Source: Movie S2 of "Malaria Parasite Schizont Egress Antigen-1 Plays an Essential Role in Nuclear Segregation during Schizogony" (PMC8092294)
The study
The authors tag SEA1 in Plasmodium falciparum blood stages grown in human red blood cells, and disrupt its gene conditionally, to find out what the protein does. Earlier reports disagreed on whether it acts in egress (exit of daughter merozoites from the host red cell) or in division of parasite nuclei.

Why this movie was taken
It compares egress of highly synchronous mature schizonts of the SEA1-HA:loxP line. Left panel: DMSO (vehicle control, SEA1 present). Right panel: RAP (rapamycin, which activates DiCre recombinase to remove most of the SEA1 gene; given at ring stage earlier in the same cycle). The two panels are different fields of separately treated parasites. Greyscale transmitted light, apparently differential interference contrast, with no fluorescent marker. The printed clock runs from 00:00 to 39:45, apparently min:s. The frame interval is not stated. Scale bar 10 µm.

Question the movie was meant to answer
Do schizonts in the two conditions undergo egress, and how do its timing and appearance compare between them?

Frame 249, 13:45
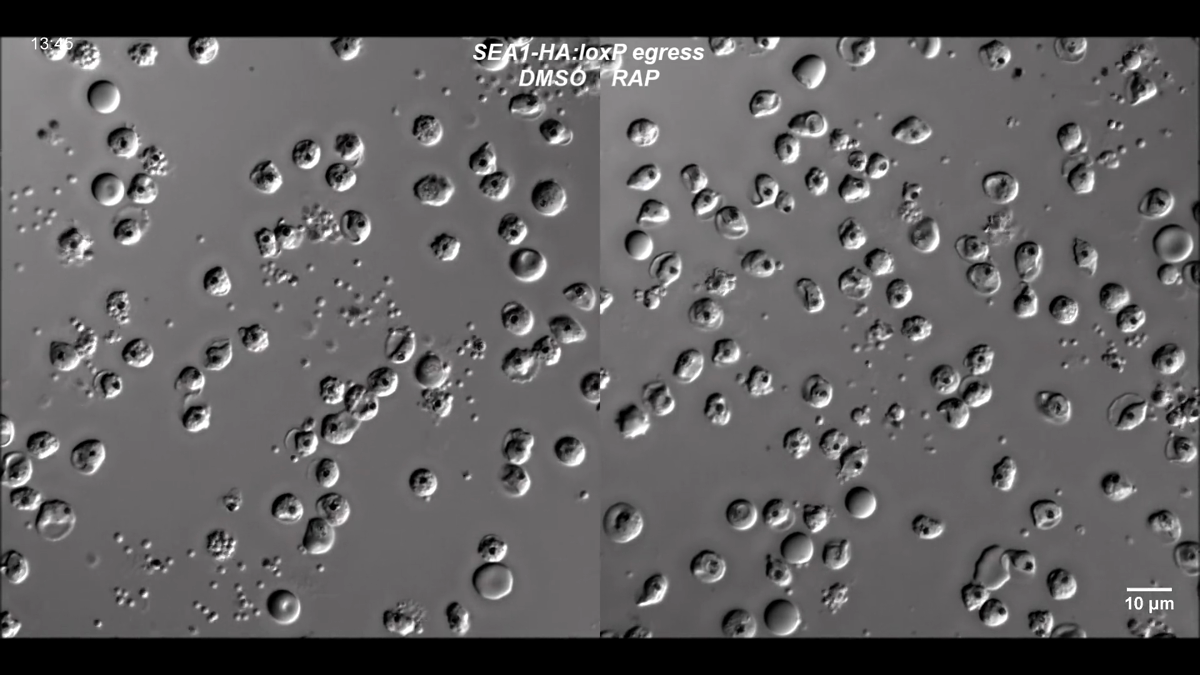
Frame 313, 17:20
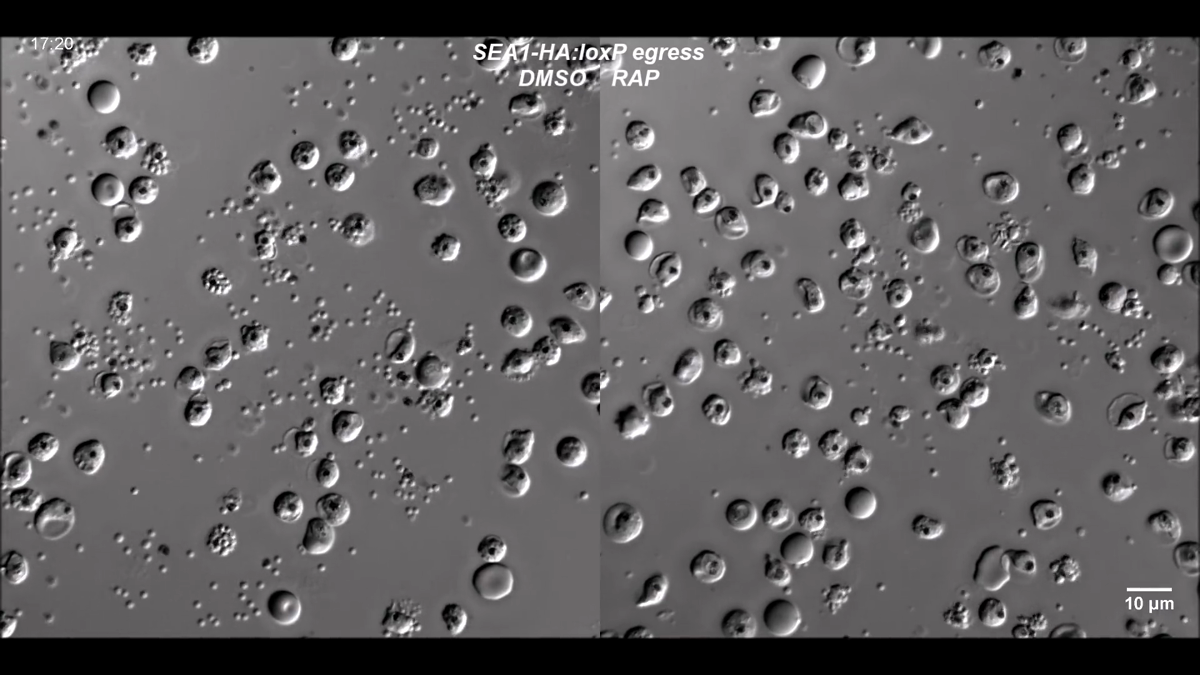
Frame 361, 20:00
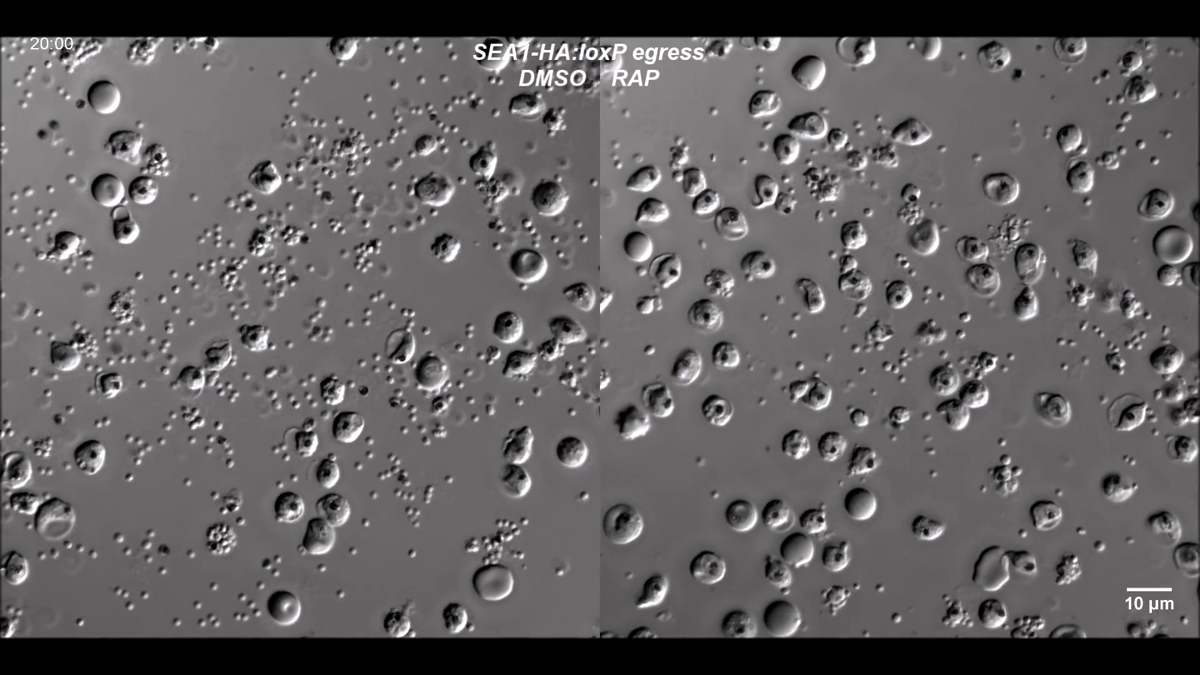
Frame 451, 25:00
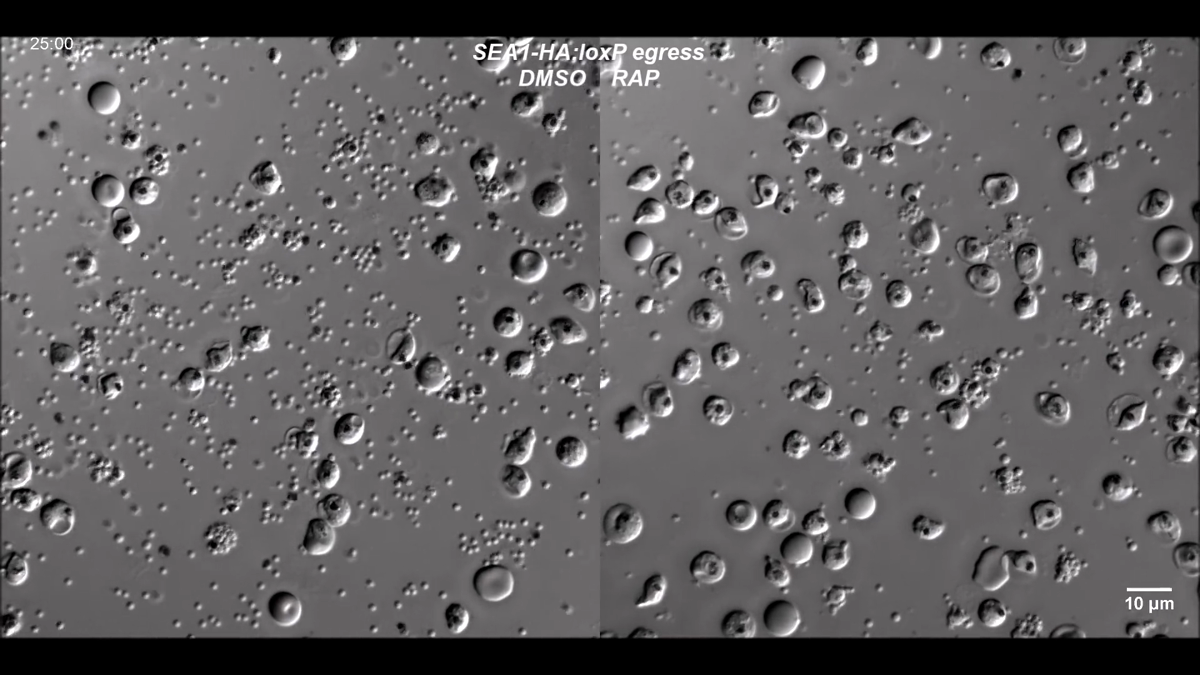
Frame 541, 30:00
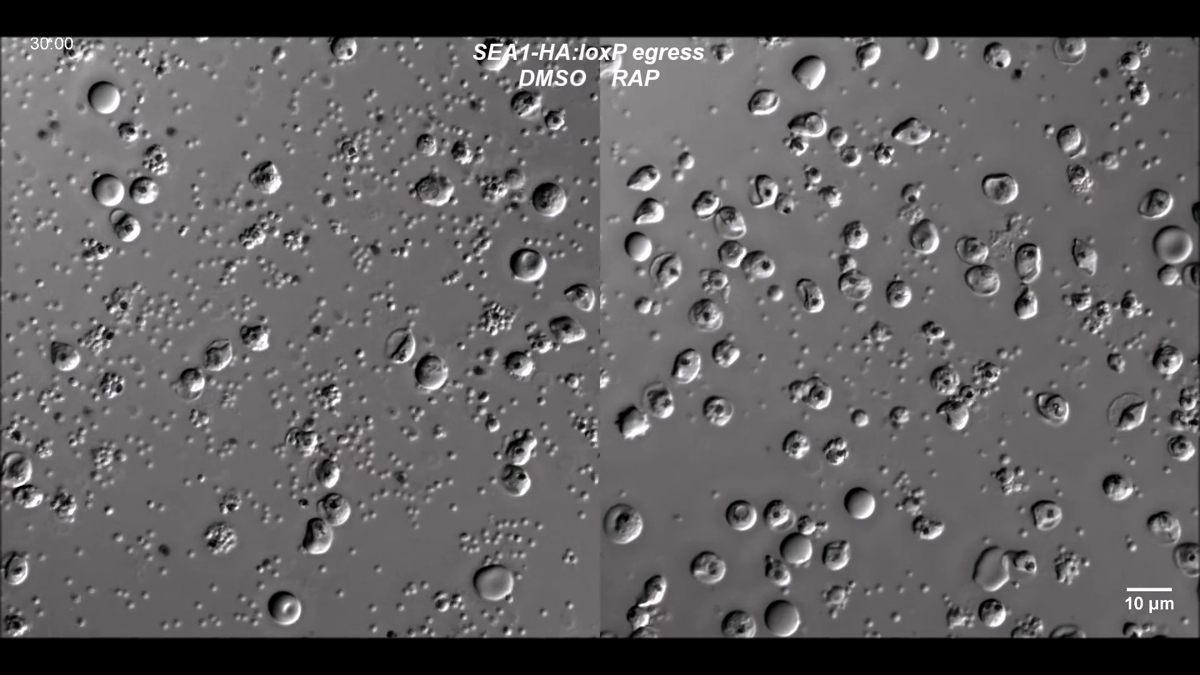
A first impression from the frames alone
SEA1-depleted schizonts shed normal-looking merozoites from the edge of an undivided core. Several RAP schizonts open as a ring of roughly normal-sized merozoites around a smooth, rounded body. The ring then thins to a few merozoites or none, and a body of about 3 to 4.5 µm, often pigmented, persists to the end. Local budding and size control therefore seem to work at the periphery while the interior stays unparcelled. A uniform arrest of division would not obviously give this pattern. Inference: if nuclei fail to divide or spread, only those reaching the surface may be packaged, leaving the others in an enlarged residual body. Defective budding or basal-complex closure could look the same.

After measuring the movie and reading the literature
Mutant malaria parasites leave oversized bodies behind
When malaria parasites lacking SEA1 burst out of red blood cells, about half of the leftover sites in this movie hold a large smooth body instead of a small pigment speck; the source paper already measured these bodies and showed that they contain misplaced DNA.

Malaria schizonts normally divide into merozoites around a small pigment-laden residual body. The first reader noticed that SEA1-depleted schizonts instead open as a ring of merozoites round a smooth body that persists. What could not be tested comes first: this movie has no DNA dye or membrane marker, so what the bodies contain and why they form must come from elsewhere.

The observation holds. In a shuffled, masked scoring of residual sites at the last frame, 23 of 45 RAP sites and 3 of 63 DMSO sites had a smooth core of about 3 µm or more; counting doubtful ones, 31 and 10. I chose the sites and had seen many before, and there is one field per condition. Dense series show six bodies emerging with attached merozoites that then thin out, for example (860,418) and (908,321). Two of 24 candidates were present at frame 1 and are excluded. Measured widths centre on 3.3 µm, with several below 3. The pattern is not universal: 14-22 of 45 RAP sites have no smooth core and are mostly clumps of undispersed merozoites, and a few DMSO sites do have one. A stricter automated detector of isolated blobs showed no RAP excess, though it discards bodies with attached merozoites.

The interpretation is partly right. In one Hoechst-stained RAP schizont the DNA stays with the enlarged body; one DMSO schizont leaves a small pigment body. The tomogram shows several envelope-bounded profiles in undivided cytoplasm beside pigment. IFA and electron microscopy show complete peripheral merozoites with nuclei clustered at the food vacuole. So budding at the edge with retained nuclei fits. But the proposed rule, that only surface-reaching nuclei are packaged, is too restrictive: most merozoites form with no nucleus. Impaired segmentation may contribute, as the authors say.

None of it is new. The paper reports residual bodies about 1.8-fold wider and containing DNA, plots their diameters and the aberrant-egress fraction, and names the large bodies in this movie's legend. Kinetochore, IMC and basal-complex mutants give related outcomes. One lead, lower contrast of RAP merozoites, was not upheld because focus alone can produce it. The finding is real, largely well read, and already published.

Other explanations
1) Agglutinated complete merozoites: fits many of the 14-22 of 45 RAP sites without a smooth core; poor for the 23 smooth ones, which lack internal merozoite relief. About 0.1 for those.
2) Small unruptured parasites present from the start: 2 of 24 candidates. Under 0.05 for the rest.
3) Swollen host ghosts: expected to be thin and low in contrast, whereas most bodies are high-contrast and pigmented, and the one stained body in S4 is Hoechst-positive. Under 0.05; untested by a host-membrane marker. For the 4-5 of 21 unpigmented bodies it is less firmly excluded.
4) Primary basal-complex or IMC closure failure, as after PfCINCH or PfMOP loss: looks similar in DIC; the source paper sees IMC outside defined merozoites and raises delayed or impaired segmentation. About 0.2 as a contributor.
5) Equal frequency in DMSO, the stated refuter: came out against (3 of 63 versus 23 of 45 by site), with the per-rupture version not run.
6) One rupture giving two bodies at (850,135), frames 211-217: one event, may be a doubly infected cell or overlapping cells; cannot tell.

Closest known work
PMC8092294 (source, opened) is the nearest: same movie, same phenomenon, quantified. Nothing of the finding is left as new.
PMC11237077 (passages opened): PfNDC80/PfNuf2 disruption gives merozoites lacking nuclei, nuclei gathered in another region, egress still occurring; same uncoupling, different genes, with a centriolar-plaque mechanism.
PMC4853479 (passages opened): PfMOP loss leaves a multinucleated agglomerate attached to the residual body; differs as an IMC defect.
PMC6522492 (passages opened): PfCINCH loss leaves daughters attached to the residual body; differs in multinucleated daughters from a contractile-ring defect.

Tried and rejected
Automated blob-size histogram: more 2.4-4.8 µm blobs in RAP but includes parts of intact cells; not used. The same detector restricted to isolated objects found no RAP excess of larger blobs (38 of 536 RAP, 44 of 480 DMSO detections with sigma over 2.3); this went against the reading, but its isolation and flat-background filter excludes bodies with attached merozoites, so it does not test them. Merozoite size difference: within resolution. Merozoite contrast as DNA readout: confounded by focus. Hoechst area thresholding: affected by clock text, display scaling and focus; only direct viewing used. A check partly failed and was redone in a check. Per-rupture body frequency: not run; per-site count used instead.

